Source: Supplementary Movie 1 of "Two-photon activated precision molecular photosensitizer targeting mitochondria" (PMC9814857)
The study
The authors make fluorescent, positively charged dyes (quinolizinium and benzimidazolium cations) designed to label mitochondria, and test how the dyes behave in living cultured HEK 293T cells and under laser light, including two-photon excitation in the near infrared.

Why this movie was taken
It follows cells stained with one of the dyes, the quinolizinium Q2 (about 2 µM in the paper's irradiation experiments), while the laser scans them repeatedly. The single channel is Q2 fluorescence, which marks mitochondria, shown in a black-red-yellow-white intensity scale; the blue pixels are not explained and are probably saturated. One panel, one field of several cells, 63x water immersion objective. The laser is uncertain: the supplement says multiphoton 800 nm, while the main text implies one-photon 458 nm for this movie. The cell line is not named in the caption. The printed clock runs from 0 to 309.6 s. Scale bar 10 µm.

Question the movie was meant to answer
Does the appearance of the Q2-labelled mitochondria change during continued irradiation, and if so how, when and where?

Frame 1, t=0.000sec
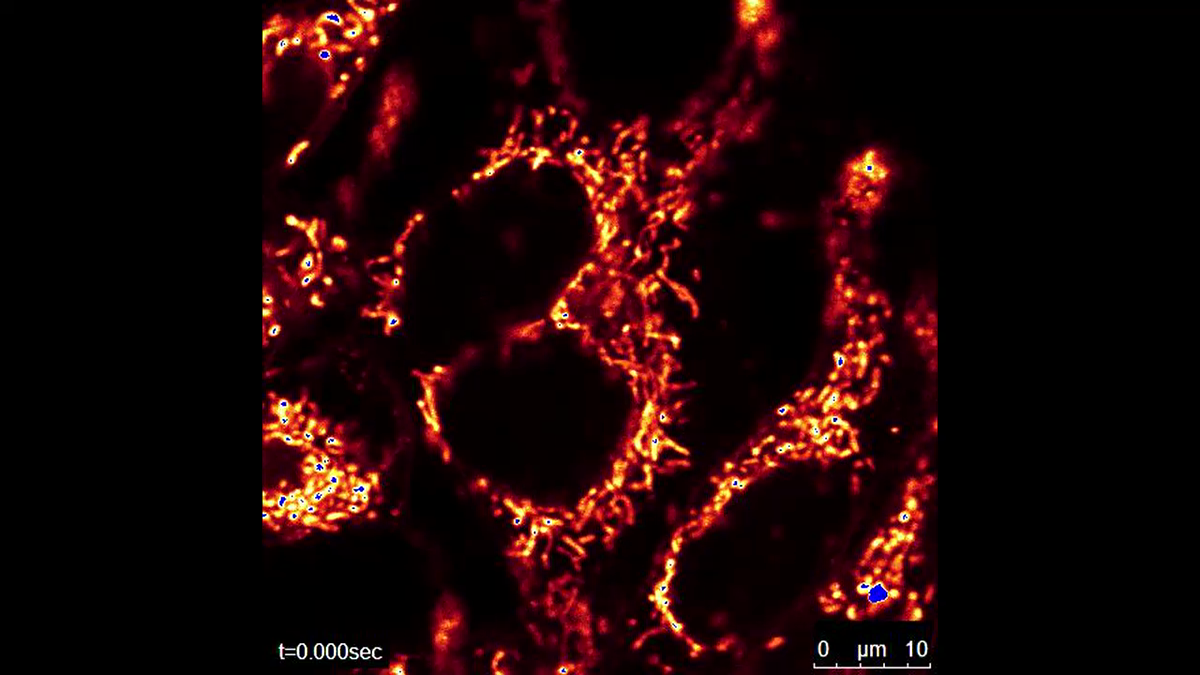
These cells carry mitochondria loaded with Q2, a permanently charged cation. Lipophilic cations of this kind are generally drawn into mitochondria by the potential, negative inside, that the respiratory chain maintains across the inner membrane as it pumps protons for ATP synthesis. Q2 probably accumulates the same way, though it may also bind cardiolipin-rich membrane, so its brightness is not a pure readout of potential.

At the start of scanning the mitochondria look largely healthy. In the central cells, thin, often branched tubules several micrometres long crowd around two large, unstained nuclei, which belong either to one binucleate cell or to two abutting cells. Nuclei and cytosol are nearly dark, so the dye is well retained in the organelles. The cells are not uniform: the one at the lower left and those on the right hold shorter, more rounded and brighter mitochondria, some probably saturating the detector. Whether these take up more dye, or are packed more densely in the focal plane, cannot be told yet.

The experiment asks whether repeated excitation disturbs this state. An excited dye inside mitochondria can simply bleach, or can generate reactive oxygen that damages membranes; tubules might then fragment or swell, and lost potential could release Q2 into cytosol and nucleus.

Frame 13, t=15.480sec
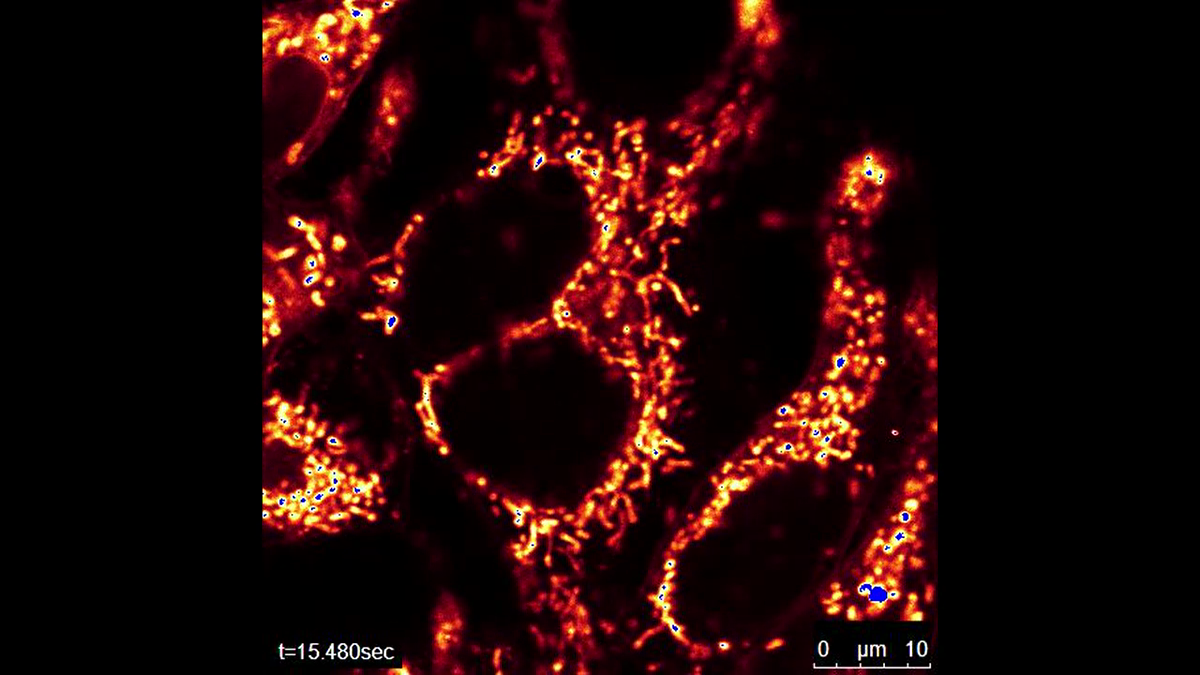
The mitochondria are already losing their tubular form. By about 8 s some tubules at the upper edge of the central cells look beaded, and by 15 s many there and in the right-hand cell are short rods or round beads. The lower central cell still keeps many branched tubules. Q2 has not bleached overall, and many beads are as bright as the tubules were or brighter.

In the upper-left cell, cytosol, nucleus and nuclear rim brighten, most clearly after 11 s, while a mitochondrion near its tip dims. Haze also spreads in the cell below it. Q2 is probably leaving these mitochondria as their potential falls and binding other membranes, so cells differ in how soon they fail.

Photosensitised oxidation by Q2 could drive both changes. Rounding this fast suggests swelling or membrane-tension collapse, although fission cannot be excluded. A slight focus shift may contribute, but would not readily explain signal filling a nucleus.

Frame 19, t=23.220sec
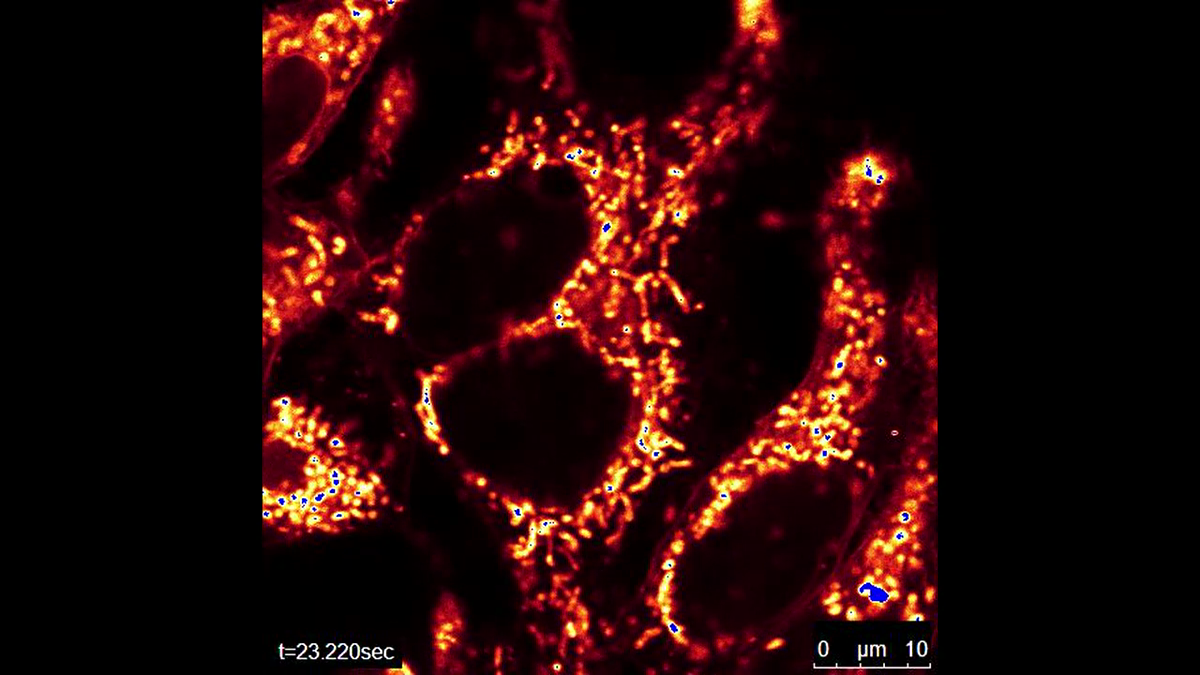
Q2 release is spreading from cell to cell, and the mitochondria lose dye before they lose their shape. In the left-hand cell below the upper-left one, haze thickens and the brightest spots fade, yet several mitochondria remain elongated rods. Leakage therefore does not require complete rounding, which fits falling inner-membrane potential, perhaps with oxidative damage making the membrane leaky.

The far-right cell is already hazy and its brightest beads begin to dim. The large right-hand cell lags behind it: its cytosol and nucleus brighten faintly and its edges become outlined, mainly by 23 s, while its beads stay bright. In the lower-left cell the dark area inside the ring of beads also starts to fill, although the beads keep their dye. Freed Q2 is probably binding other membranes, and faint spots inside the right-hand nucleus could be nucleoli, since cationic dyes often bind RNA.

The central cells are more resistant. Many tubules at their lower and right margins persist, although the cytosol between the two nuclei begins to haze from about 19 s and mitochondria on the left flank of the upper nucleus dim slightly. Such local dimming could also reflect movement out of focus.

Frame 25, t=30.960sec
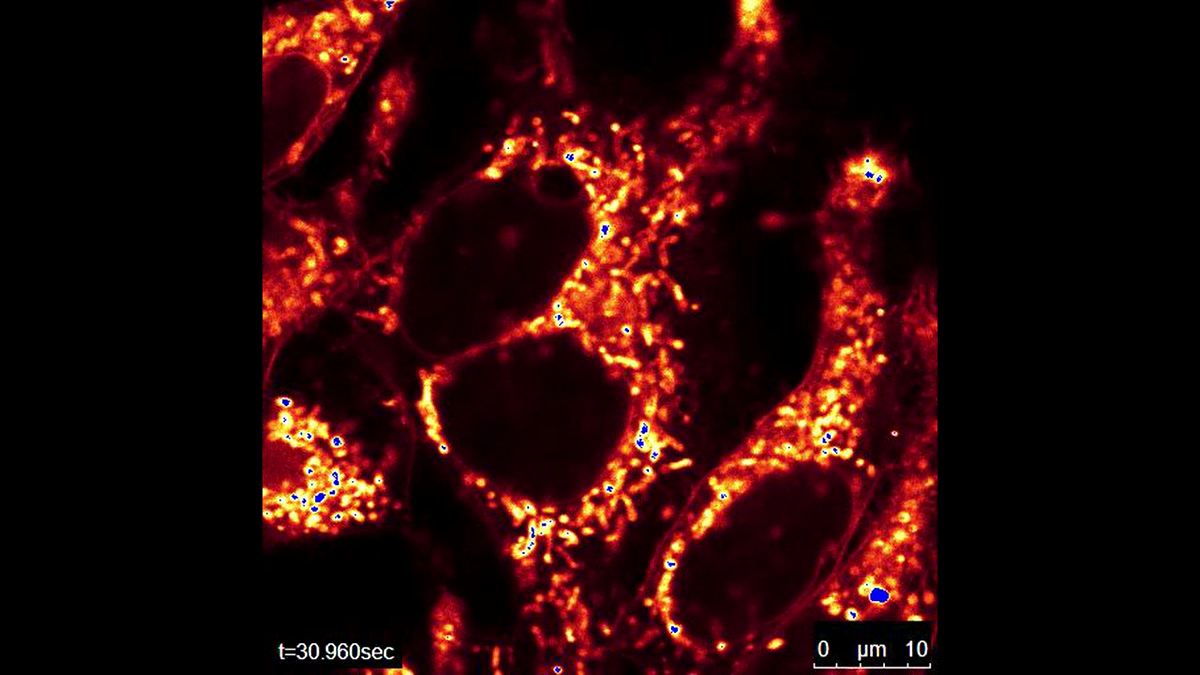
The central cells are now failing too, so their earlier resistance was a delay. Haze keeps thickening in the cytosol between the two nuclei, and by 31 s it partly hides the mitochondria there, while many of the long tubules beside it have become short rods and beads. Here release and shape loss advance together.

Freed Q2 is probably partitioning into other membranes: a thin rim now traces the upper nucleus and the small dark round body beside it, as expected if dye enters the nuclear envelope and the ER continuous with it. Both central nuclei gain the same very faint haze, yet mitochondria along the lower nucleus's flanks remain bright, so neighbouring mitochondria differ in how long they hold dye.

The far-right cell's beads dim clearly. In the large right-hand cell the cytosol fills but most beads still hold, and in the lower-left cell the enclosed dark area brightens steadily while the beads stay at full brightness.

Whole-field signal is now about a third above its starting level on the display scale, so bleaching cannot dominate yet. Dye leaving crowded mitochondria may be relieved of self-quenching, as reported for the cationic dye TMRM after uncoupling [PMC3587568].

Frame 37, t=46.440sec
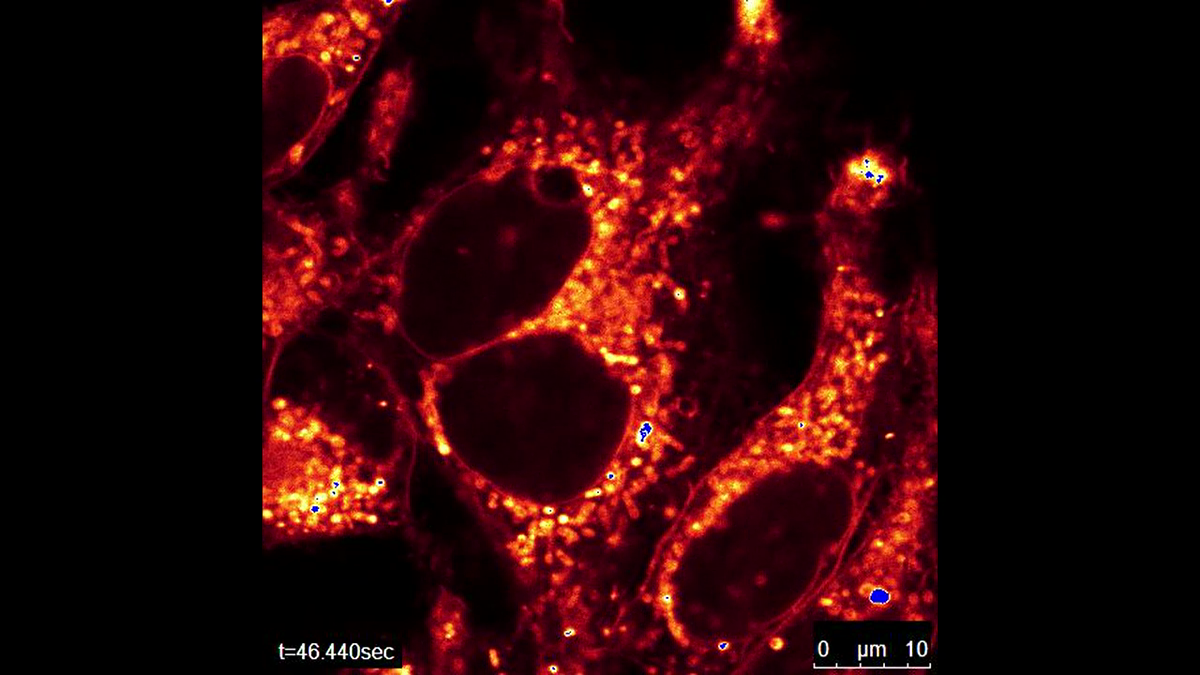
The cells that had held most of their Q2 now fail, so nearly every cell in view is losing dye from its mitochondria. In the large right-hand cell the beads dim sharply between about 31 and 39 s as the cytosol between them fills. In the lower-left cell the beads dim from about 39 s, while the area they surround, taken earlier as nucleus, has been filling since about 20 s and is nearly as bright as the fainter beads by 46 s.

Around the lower central nucleus, mitochondria on the left flank fade by 39 s and a thin rim then appears. The nuclear interior gains only a faint haze, which favours Q2 binding the nuclear envelope and ER over filling the nucleoplasm. The haze between the nuclei merges into a broad glow.

A thin-walled ring about 1.7 µm across, with a bright bead on its wall, stands clear beside the lower nucleus from about 35 s. It could be a swollen or curled mitochondrion, or a vesicle outlined by freed dye.

Failure still varies between organelles: a cluster on that nucleus's right flank stays saturated, probably because some mitochondria retain potential or bind Q2 tightly. Total signal stops rising at about 31–35 s and begins to fall, so bleaching or dye loss may now add to the dimming.

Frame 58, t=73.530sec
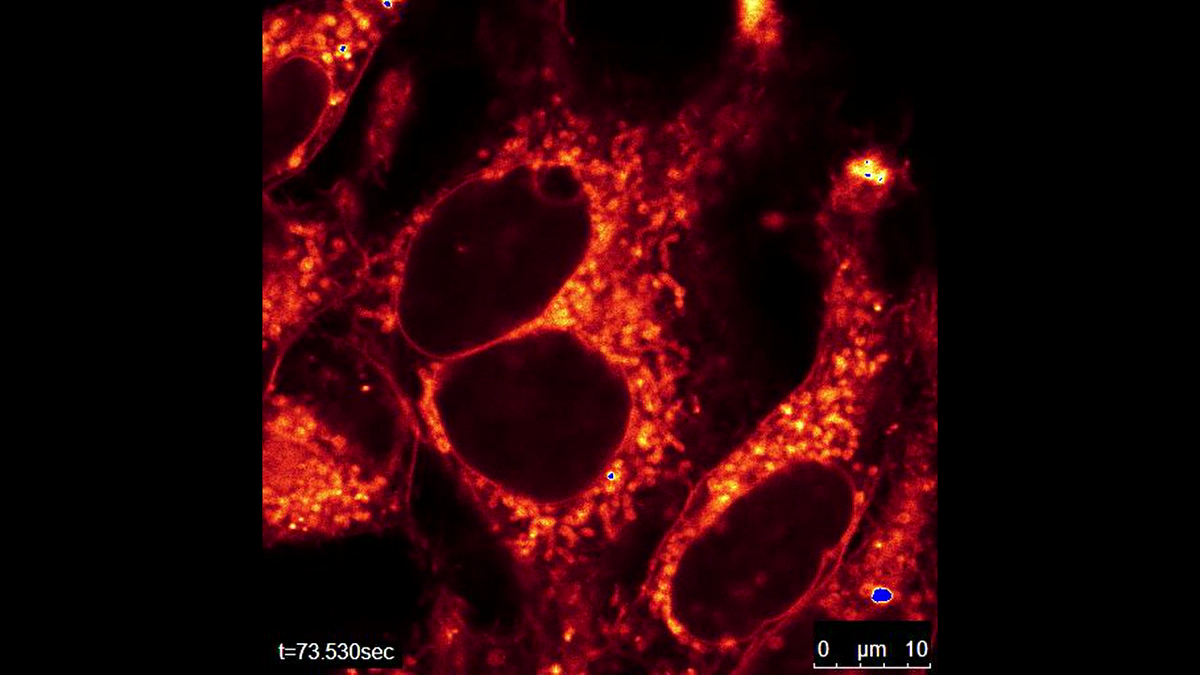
The last mitochondria that had held out are now giving up Q2, so the cells are moving toward a more even, low-contrast state. The saturated cluster on the lower central nucleus's right flank dims by about 54 s, so its resistance was only a delay. In the lower-left cell, beads fade almost into their surroundings by about 58 s. Most of this loss comes early; later change is slower, as if little strongly retained dye remains.

The rims of the central nuclei become more continuous, consistent with Q2 settling in the nuclear envelope and ER, but nuclear interiors do not brighten further. Bleaching or loss from the cells therefore probably contributes more to the dimming now.

Mitochondria nevertheless remain recognisable. Some in the central and large right-hand cells look ring-like, possibly swollen organelles with dye bound to their membranes, or curled tubules. Short rods also persist, so losing dye need not dismantle the organelle. Isolated saturated spots remain, but may not be energised mitochondria.

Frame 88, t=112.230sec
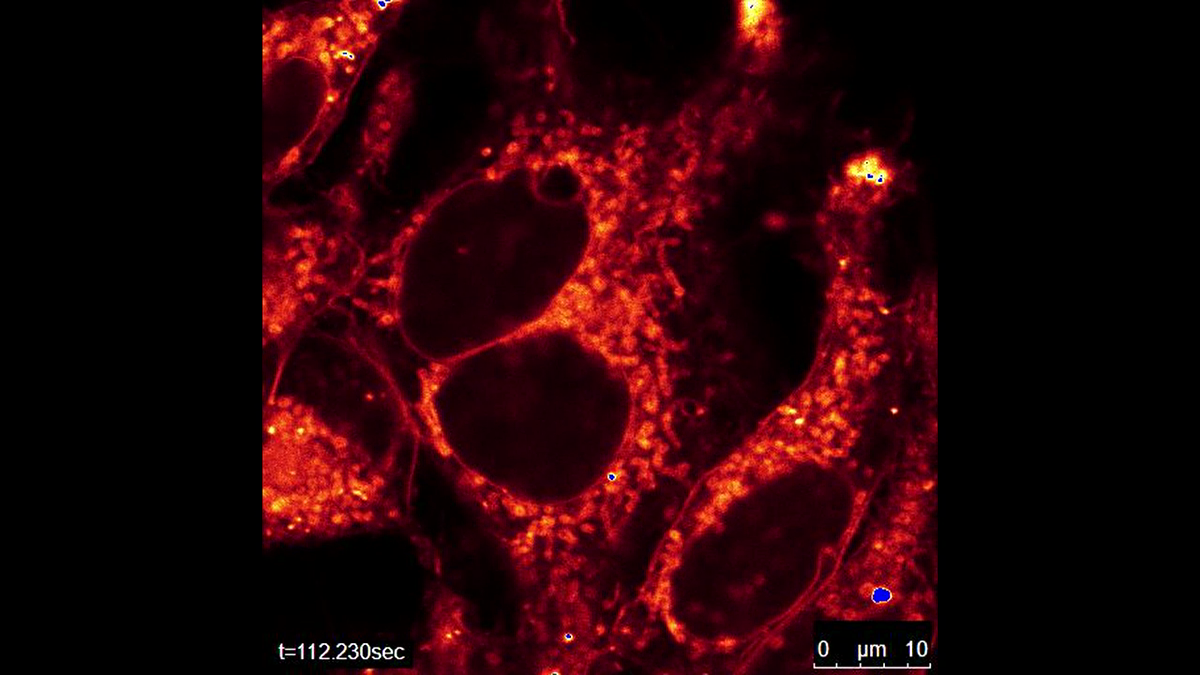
The fast collapse has given way to slow decline: the mitochondria have already lost most of the Q2 they are going to release quickly. In the large right-hand cell the remaining beads dim gradually, and no nucleus fills further, so bleaching or loss of dye from the cell now probably outweighs redistribution.

What remains is probably dye bound to membranes rather than held by potential. More mitochondria along the upper edge of the central cells show darker centres, consistent with swollen matrices outlined by stained membrane, although small curled tubules would look similar. Yet a few thin tubules persist at that region's right margin, bending and straightening over these seconds, so even now fragmentation is incomplete. The bending need not be active transport.

Beside the lower nucleus, the thin-walled ring seen since about 35 s persists with little change in size, and its bright bead has moved round to the side away from the nucleus. A lasting, dark-centred structure of this kind is more like a vesicle, perhaps swollen ER or an endosome with an attached mitochondrion or dye deposit, than a briefly curled tubule. Small bright spots in the right-hand cell intensify until about 97–104 s, then one fades slightly; these may be lysosomes or dye aggregates rather than recovering mitochondria.

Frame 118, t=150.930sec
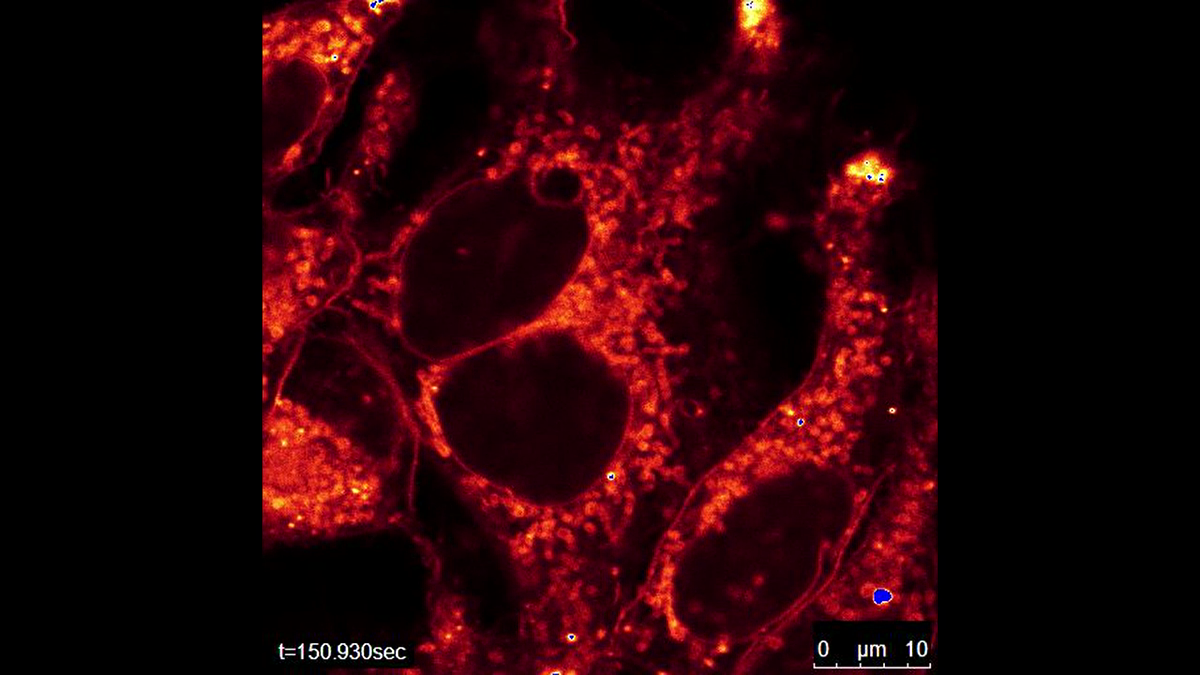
The mitochondria keep changing shape after most of their rapid Q2 loss is over, so the damage outlasts the release. More of them now show a stained rim around a darker centre, especially along the upper edge and below the lower nucleus of the central cells, in the upper-left cell and in the large right-hand cell. This strengthens the case for swollen matrices outlined by membrane-bound dye, although curled tubules remain possible. In other cells, strong illumination likewise swells mitochondria into round, hollow structures [PMC8161535].

The long tubule at the central cells' right margin separates from the strand above it by about 124–128 s and becomes a short rod. By 143–151 s the rod bends and a knob stands out at its free end, but it remains traceable. Breakage, thinning of the link or tilting out of focus could explain the gap. Thin rods beside the lower nucleus persist, so the collapse is still uneven.

Nuclei fill no further and overall dimming is slight. One spot in the right-hand cell stays saturated from about 128 s while nearby mitochondria do not brighten, which suggests local Q2 accumulation, perhaps in a lysosome or aggregate, rather than recovered potential.

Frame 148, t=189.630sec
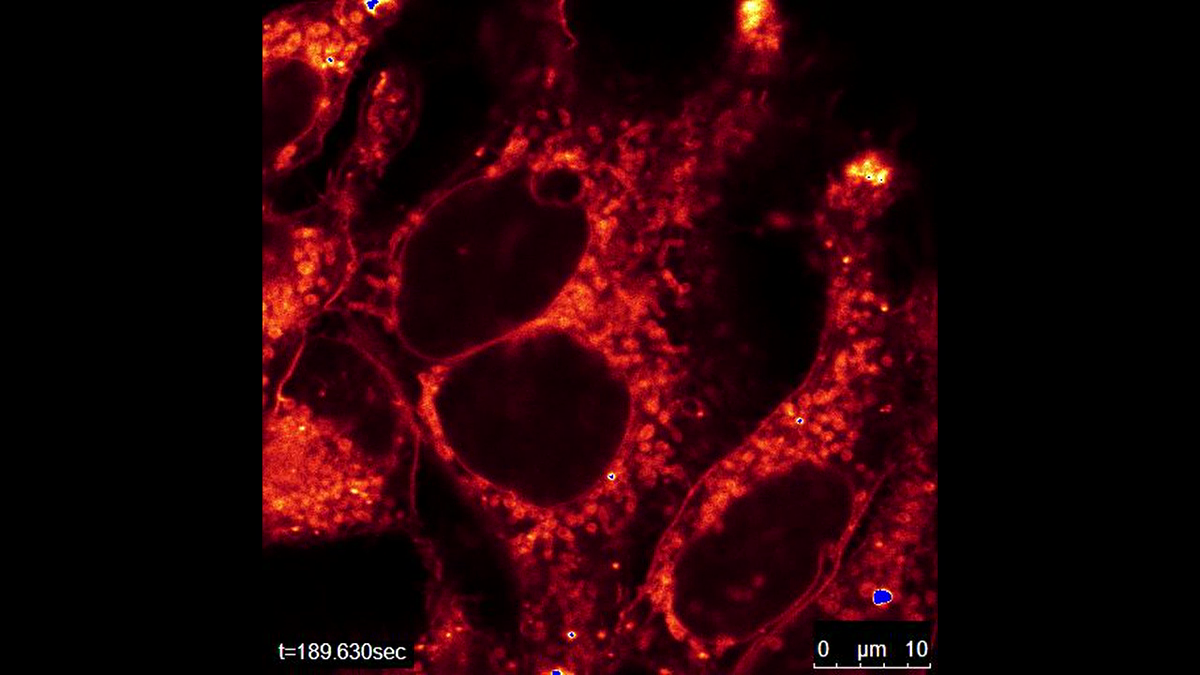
The damage is now slow and mostly structural: the cells lose little more Q2 overall, but mitochondria and at least one cell process keep changing shape. In the left-hand cell, mitochondria near the border with the central cell become rounder, plumper and better separated, and several look somewhat brighter. The bright cluster at the upper-left cell's tip also gains signal and saturates again, while the similar cluster at the upper end of the large right-hand cell loses its saturation by about 186 s. Opposite local changes like these fit cell movement or a small focus change, with swelling contributing, and are not evidence of regained potential.

The narrow process between the upper-left and central cells gradually broadens, from about 4.6 µm at 151 s to 5.0 µm at 190 s. A faint outline, probably its plasma membrane, separates from the mitochondria by about 174 s, and darker cytosol lies between them. Water entry after loss of ion control could do this, since failing ATP supply weakens ion pumps, but a shift in the optical section could too.

Elsewhere the state is nearly stationary. Ring-like mitochondria persist in the large right-hand cell, short finger-like ones beside the upper central nucleus remain elongated, and nuclei fill no further.

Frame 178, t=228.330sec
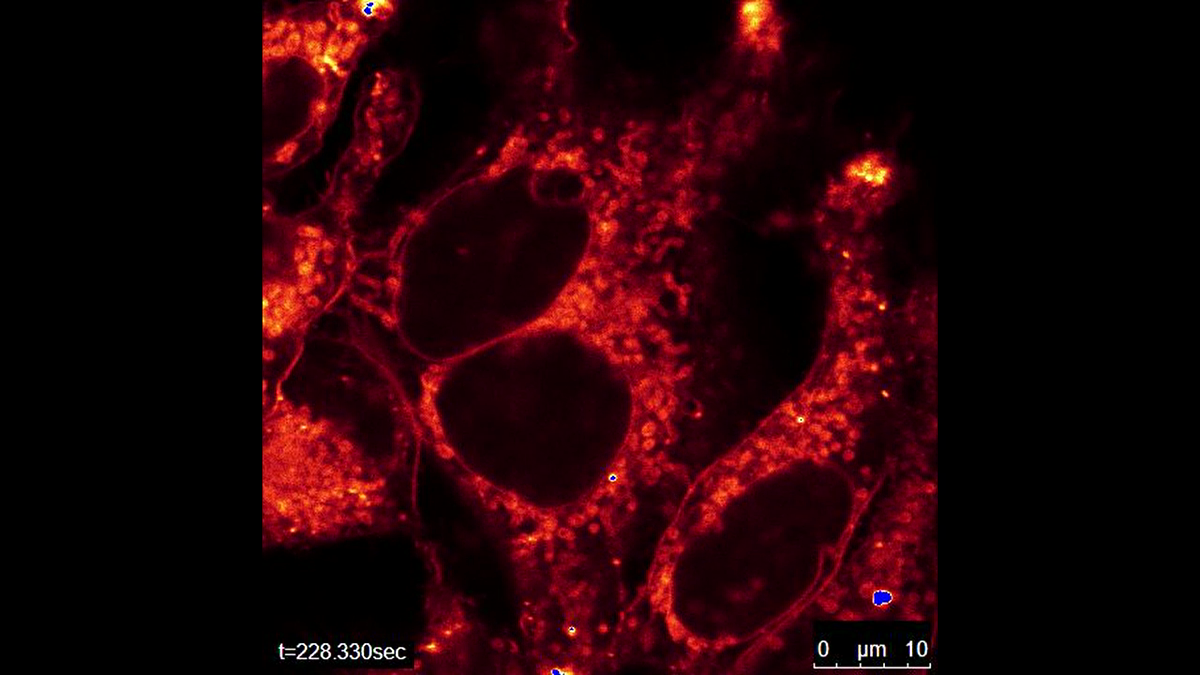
The cells have lost most of their readily released Q2, and what continues is slow remodelling of damaged organelles. At the central cells' right margin, the surviving short rod, which remains from the long tubule seen there earlier, changes into a bent, knobbly chain beside a dark, round space that opens from about 205 s and is clearest by 228 s. That space could be a swelling vacuole or ER cisterna pushing the mitochondrion aside, but slow drift through the optical section could also reveal it. Other curved rods persist nearby, so conversion to rings or spheres is still incomplete.

In the large right-hand cell, many mitochondria remain stained rims around darker centres, consistent with swelling that has largely run its course. Its long-saturated spot weakens from about 205 s and is no longer saturated after about 221 s, perhaps by bleaching, leaking or moving slightly out of focus. The bright tip of the upper-left cell instead keeps gaining signal, so local changes do not all run one way. Nuclei do not refill and mitochondria show no general rebrightening, giving no sign of recovered potential.

